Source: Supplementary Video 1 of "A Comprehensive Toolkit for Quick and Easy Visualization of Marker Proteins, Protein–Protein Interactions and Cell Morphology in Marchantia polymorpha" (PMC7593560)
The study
The authors test transient biolistic transformation with fluorescent marker proteins, a protein-interaction assay and several dyes as tools for imaging cells of the liverwort Marchantia polymorpha.

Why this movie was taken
It is part of the tests of propidium iodide (PI) on rhizoids, the tubular cells of young gemmae. PI is used as a cell wall dye in living plant cells; it is kept out by intact membranes but enters damaged cells and binds DNA. Gemmae (ecotype Tak-1; age in this movie not stated) were stained with 10 mg/L PI for 10 min and rinsed; rhizoid time-lapse work used Johnson's growth medium as mounting medium. Confocal microscopy. Left: fluorescence, shown in green, taken to be PI. Right: the same field in transmitted light. Two rhizoids are in view. The printed clock runs from 0 to 300 sec over 21 frames, so about 15 s apart. There is a scale bar, but its length is not stated.

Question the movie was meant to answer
Where is the PI signal in the rhizoids, and what, if anything, happens to the stained rhizoids over time?

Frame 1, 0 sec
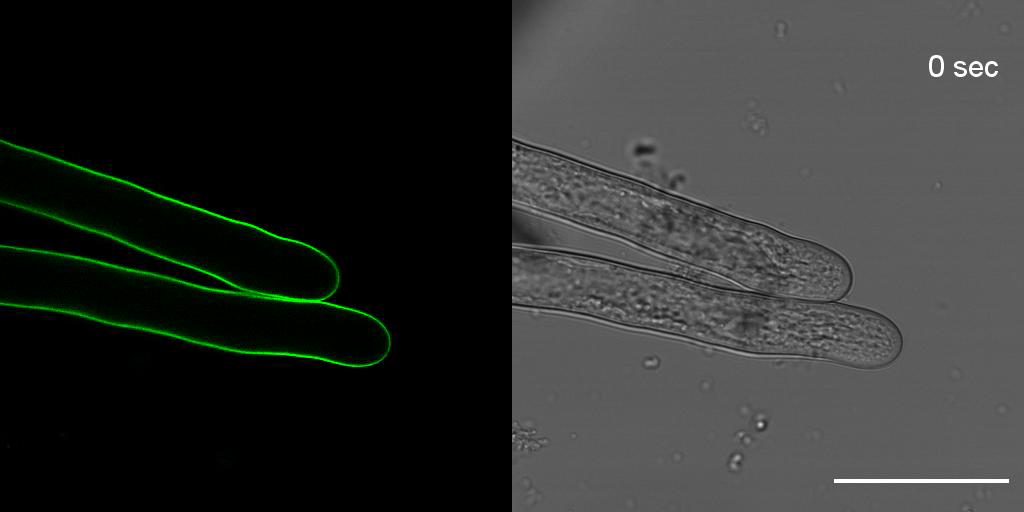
Each of these two rhizoids is a single tubular cell that anchors the gemma and takes up water and nutrients. Rhizoids elongate by tip growth: turgor stretches the soft wall of the apical dome, while vesicles, delivered there with help from the actin cytoskeleton, fuse with the plasma membrane and supply new wall and membrane. Behind the dome the wall stiffens, so the cell lengthens while its flanks hold their width. PI probes both wall and membrane. In other plant cells it binds negatively charged wall polymers, notably de-esterified pectin, and an intact plasma membrane keeps it from reaching nucleic acids inside. The time-lapse therefore tests whether stained rhizoids stay sealed, and whether they still grow.

At the start both cells look intact and probably alive. PI traces a continuous thin line along the flanks and around each rounded apex, and the interiors are dark, with no stained nucleus or cytoplasm, so the membranes are excluding the dye. In transmitted light, granular cytoplasm fills the tubes close up to the wall, with no sign of plasmolysis, and becomes finer and clearer just under the apex, as expected of a tip packed with small vesicles. One frame cannot show whether the cytoplasm is streaming or the tips are advancing.

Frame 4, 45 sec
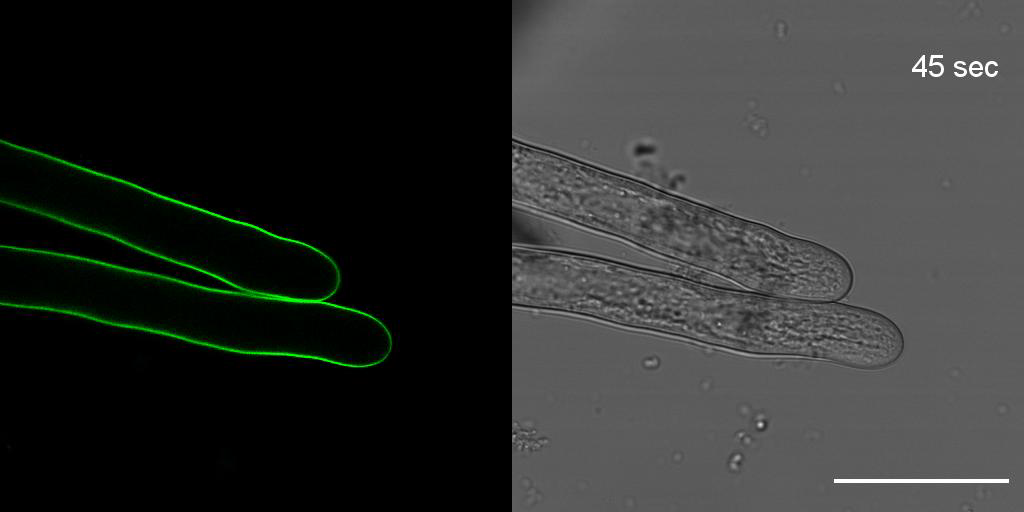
Both rhizoids are alive and moving their contents. Behind the apex the granules lie in short lengthwise rows, most clearly in the longer cell, and in the shank of that cell most of them creep toward the tip, by roughly a hundredth of the scale bar over these 45 s. Slow, axial movement is what Marchantia rhizoids are known for: mitochondria there travel at only about 0.04 µm/s, and mutants in the single myosin XI have short rhizoids (PMC7689712). Myosin pulling organelles along actin is therefore the likely motor, though nothing here labels it, and cytoplasm simply following a growing tip would look similar. A darker patch in each shank holds its position, so not everything is being carried along; it could be a nucleus or an organelle cluster, but nothing here identifies it.

The membranes still exclude PI: the interiors remain dark, and the wall signal stays continuous around flanks and domes. Both domes keep their shape. The longer cell's apex may already have advanced, by a little over half a hundredth of the scale bar in both views, but so small a step is only a hint of tip growth.

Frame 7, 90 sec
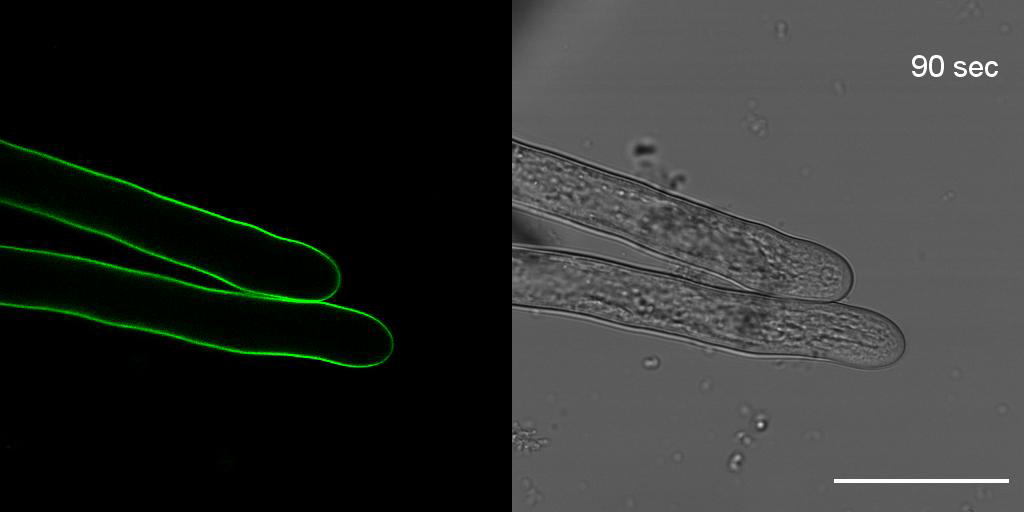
The longer rhizoid is growing at its tip. Its apex lies about a hundredth of the scale bar farther out than at 45 s, equally in the PI and transmitted-light views, while its flanks and the nearby debris stay put. The step is small, but agreement between the two views makes drift unlikely; turgor is probably stretching the dome while secretion supplies wall. The shorter cell's tip has moved too little to call.

The stained wall over the longer cell's apex is also beginning to dim, by about a quarter since the start, while its flanks keep their brightness, so general bleaching is not the cause. Stretching that thins the stained wall would do this, and so would insertion of wall material that carries less dye.

Both cells keep rearranging their granules, while the darker shank patches stay in place. In the shorter cell, a small rounded body with a distinct rim sits just under the apex from 60 to 90 s, hardly moving. It could be a small vacuole or a ring of organelles around the vesicle pool; nothing here identifies it.

The PI signal stays at the cell boundary and the interiors remain dark, so the membranes are still excluding the dye.

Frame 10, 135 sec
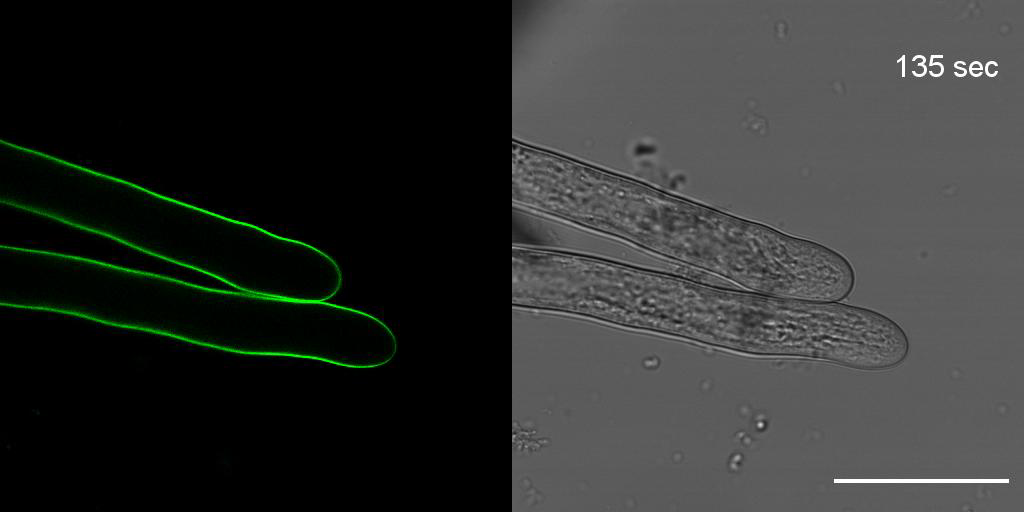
The longer rhizoid's tip growth is speeding up. Its apex has moved out by about one and a half hundredths of the scale bar, half as much again as in the previous interval, in the same direction and in both views, while its flanks and the nearby debris stay put. The shorter cell's apex has crept outward by about a fifth of that. Its total since the start is still under a hundredth, but both views agree, so it is probably growing slowly too.

As the longer cell accelerates, PI at its very apex falls to about half its starting brightness, without a gap and without dimming of the flanks. The stained wall is probably being stretched and thinned faster than dye-binding material is restored. New wall rich in methyl-esterified pectin, which should bind less PI, or a slight tilt of the dome out of focus could add to the loss. The interiors remain dark, so the membranes are still sealed.

Granules keep rearranging in both cells. In the shorter cell, the rounded subapical body is clear at 105 s but has lost its distinct rim by 120 s. That favours a loose ring of organelles over a vacuole, although a vacuole leaving focus would look similar.

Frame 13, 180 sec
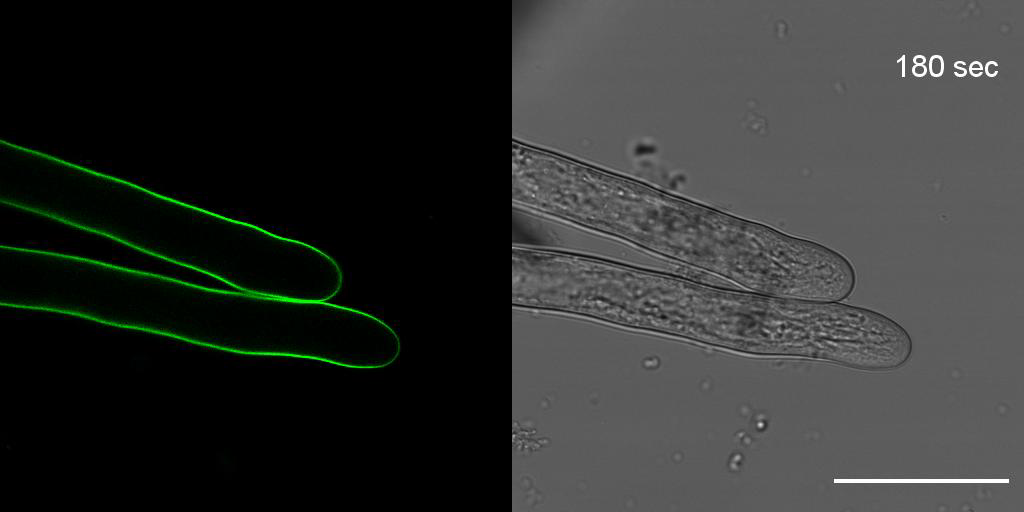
The longer rhizoid is in a burst of tip growth. Its apex advances about two hundredths of the scale bar in this interval, equally in both views, while its flanks and the debris outside hold position. Around 135 to 165 s it moves at nearly three hundredths per minute, more than three times its starting rate. The shorter cell moves about a quarter as far, so the burst belongs to this one cell rather than to the shared medium.

PI over the longer cell's apex is faintest at 150 to 165 s, at less than half its starting brightness, and begins to recover by 180 s. The minimum comes just after the fastest growth. This fits a wall that yields and thins first and is thickened by secretion slightly later, so loosening and wall supply need not be in step from moment to moment. The dome nevertheless keeps its curvature without swelling, and PI stays out of both interiors, so the thinned wall still contains turgor.

Granules keep shifting behind both apices. By 180 s the finer-textured zone beneath the longer cell's dome has become somewhat deeper. Larger organelles may be lagging behind the fast-moving tip, or may be held back from it by apical actin.

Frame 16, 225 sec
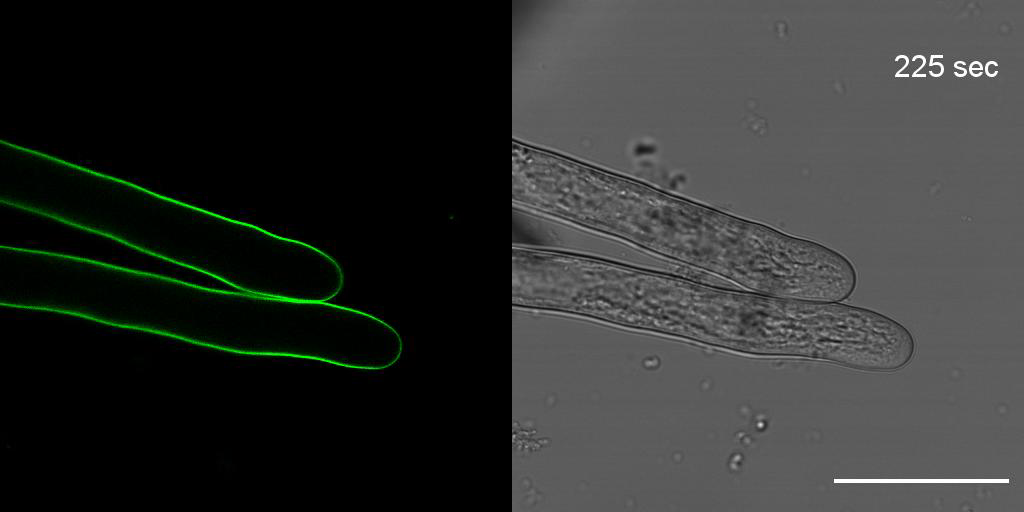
The longer rhizoid's growth burst is subsiding, while the shorter cell keeps extending slowly. The longer apex moved out by a little over a hundredth of the scale bar, about half to two thirds of the previous step. The shorter one moved roughly half a hundredth, with its flanks and the debris beside it staying put. The two neighbours share the same medium and dye, so their different timing probably reflects each cell's own wall yielding and secretion.

As the longer cell slows, PI over its apex keeps brightening, though it is still weaker there than along the flanks. Recovery at a lower growth rate suggests that wall material is now accumulating at the dome faster than extension thins it. In lily pollen tubes, apical PI is read as a marker of wall material and secretion, although stretching can also lower it (PMC5371762). De-esterification of pectin already in place would raise the signal too. Both interiors stay dark, so neither membrane has become leaky during the burst.

Granules continue to change places within lengthwise or slightly oblique rows, and the finer-textured zone under the longer cell's dome remains deep.

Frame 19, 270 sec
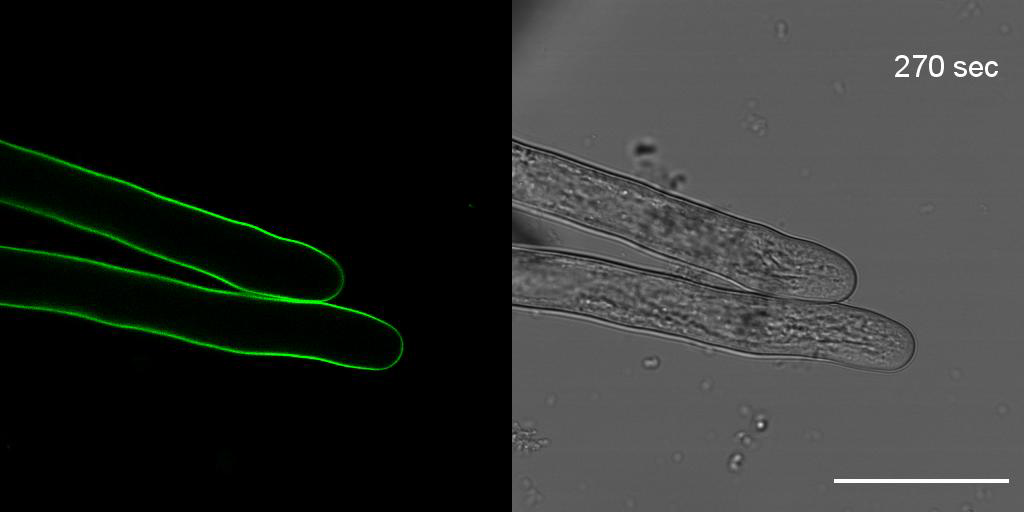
The two rhizoids are converging in growth rate: the longer cell has settled after its burst, while the shorter one is speeding up. The longer apex advanced by about a hundredth of the scale bar. The shorter moved by about seven tenths of that, its largest step so far, in both views, while its flanks and the debris beside it stayed put. The earlier difference was therefore not a fixed property of the two cells.

PI over the longer cell's apex remains well above its minimum. Over the shorter cell's dome it has begun to fade as that cell speeds up, while the flanks hold. Seeing the same inverse relation in the second cell supports the idea that faster extension thins the stained wall or dilutes it with less-stained material. Both domes stay rounded and both interiors dark.

In the shorter cell, a rounded outline reappears beneath the apex at 240 s, then gives way to lengthwise rows of granules by 270 s. Its coming and going fits organelles briefly circling the tip zone, although a vacuole passing through focus remains possible. In the longer cell, granules have moved back closer to the slower apex by 270 s.

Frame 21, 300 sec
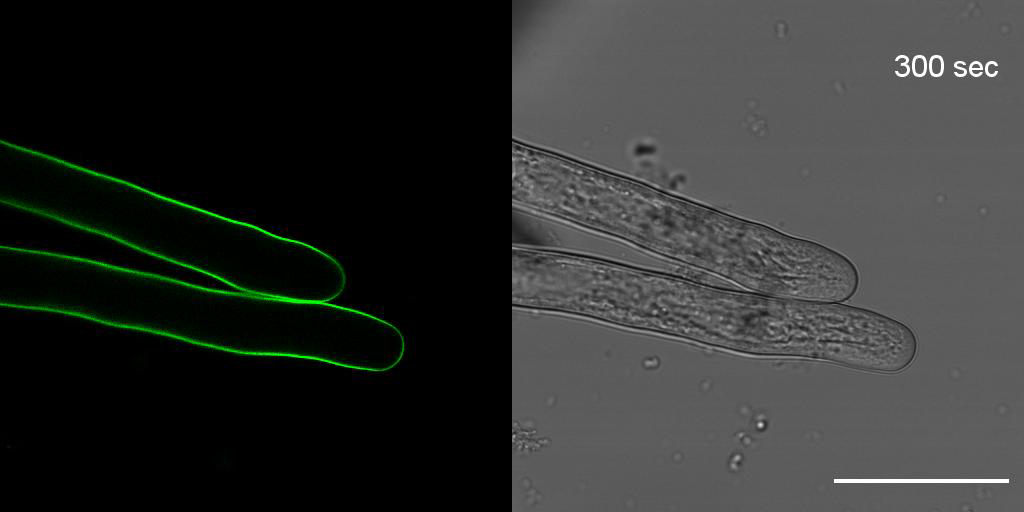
Both rhizoids are still extending as the movie ends, now at about the same rate. In these 30 s each apex has moved out by a little over half a hundredth of the scale bar in both views, or about one hundredth per minute. The gentle bends in the flanks stay in place behind the advancing domes, which fits local wall yielding and secretion rather than whole cells sliding forward. Added up, the longer cell has advanced by about eight hundredths of the scale bar and the shorter by about three.

PI at the longer cell's very apex has returned to about its starting brightness now that the cell grows slowly again. The shorter cell's dome, growing faster than at the start, is about a fifth dimmer. Wall stained at the apex thus seems to thin and recover with growth, although a small change in focus at the domes cannot be excluded.

Granules behind the apices keep rearranging within lengthwise and oblique rows, so transport persists.

PI stays at the cell boundary throughout and never fills an interior, as expected of wall staining outside an intact membrane, though wall and membrane are not resolved here. The stained cells therefore stay sealed and active for five minutes; without unstained controls, a slowing effect of the dye cannot be excluded.

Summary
Each rhizoid is a single cell that lengthens at its apex: turgor stretches the soft dome while secretion supplies wall and membrane, and the stiffer flanks hold their shape. Both cells appeared intact at 0 sec. The longer one grew in a burst. Its apex was clearly advancing by 90 sec, ran at nearly three hundredths of the scale bar per minute around 135 to 165 sec, and slowed to about one by the end, a total of about eight hundredths. The shorter cell started more slowly and gradually sped up to the same final rate, a total of about three. Flanks and debris stayed put, so this is local extension rather than sliding. PI over each apex changed inversely with growth: in the longer cell it fell to less than half at 150 to 165 sec and recovered as growth slowed, and in the shorter cell it faded late as growth quickened. Wall yielding and wall supply were therefore probably out of step for short periods, although the domes stayed rounded and sealed. Granules rearranged in lengthwise rows, and in the shanks they crept on average toward the tip.

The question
PI marks the boundary of both rhizoids, flanks and apex, and no interior fills between 0 and 300 sec. This fits wall staining outside an intact membrane, although wall and membrane are not resolved. Over time the flanks stay evenly stained, the apical signal dims and recovers with growth, and both cells continue to extend and move their contents. The movie clearly answers where the signal is and whether these cells stay active, but only partly whether PI is harmless. It has two cells, five minutes, no unstained control and no scale length, so a slowed growth rate or later damage cannot be excluded.

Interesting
First, apical PI falls when growth is fast and recovers when it slows, with the minimum in the longer cell 15 to 30 sec after the fastest growth. The wall could be thinned by stretching and rebuilt by later secretion, or new methyl-esterified pectin could bind less PI until it is de-esterified. In lily pollen tubes PI is used as a marker of secretion, with stretching a known complication (PMC5371762). The dimming and recovery are clear, and the flanks exclude bleaching; a tilt of the dome out of focus is not excluded, though the line does not blur. Three-dimensional imaging, pectin antibodies and a membrane marker would help.

Second, growth is unsteady: a threefold rise and fall in one cell and a slow rise in the other. This could be one cycle of the pulsing growth reported for root hairs and pollen tubes (PMC9363702), but one burst does not make an oscillation. Longer recording with a calcium or pH reporter could test it.

Third, a dark patch in each shank stays nearly fixed among moving granules, perhaps shifting slightly forward in the longer cell. It could be an anchored nucleus or organelle cluster. Its persistence is fairly certain, its identity unknown. A nuclear marker, longer imaging and actin or microtubule inhibitors would show what it is and what holds it.

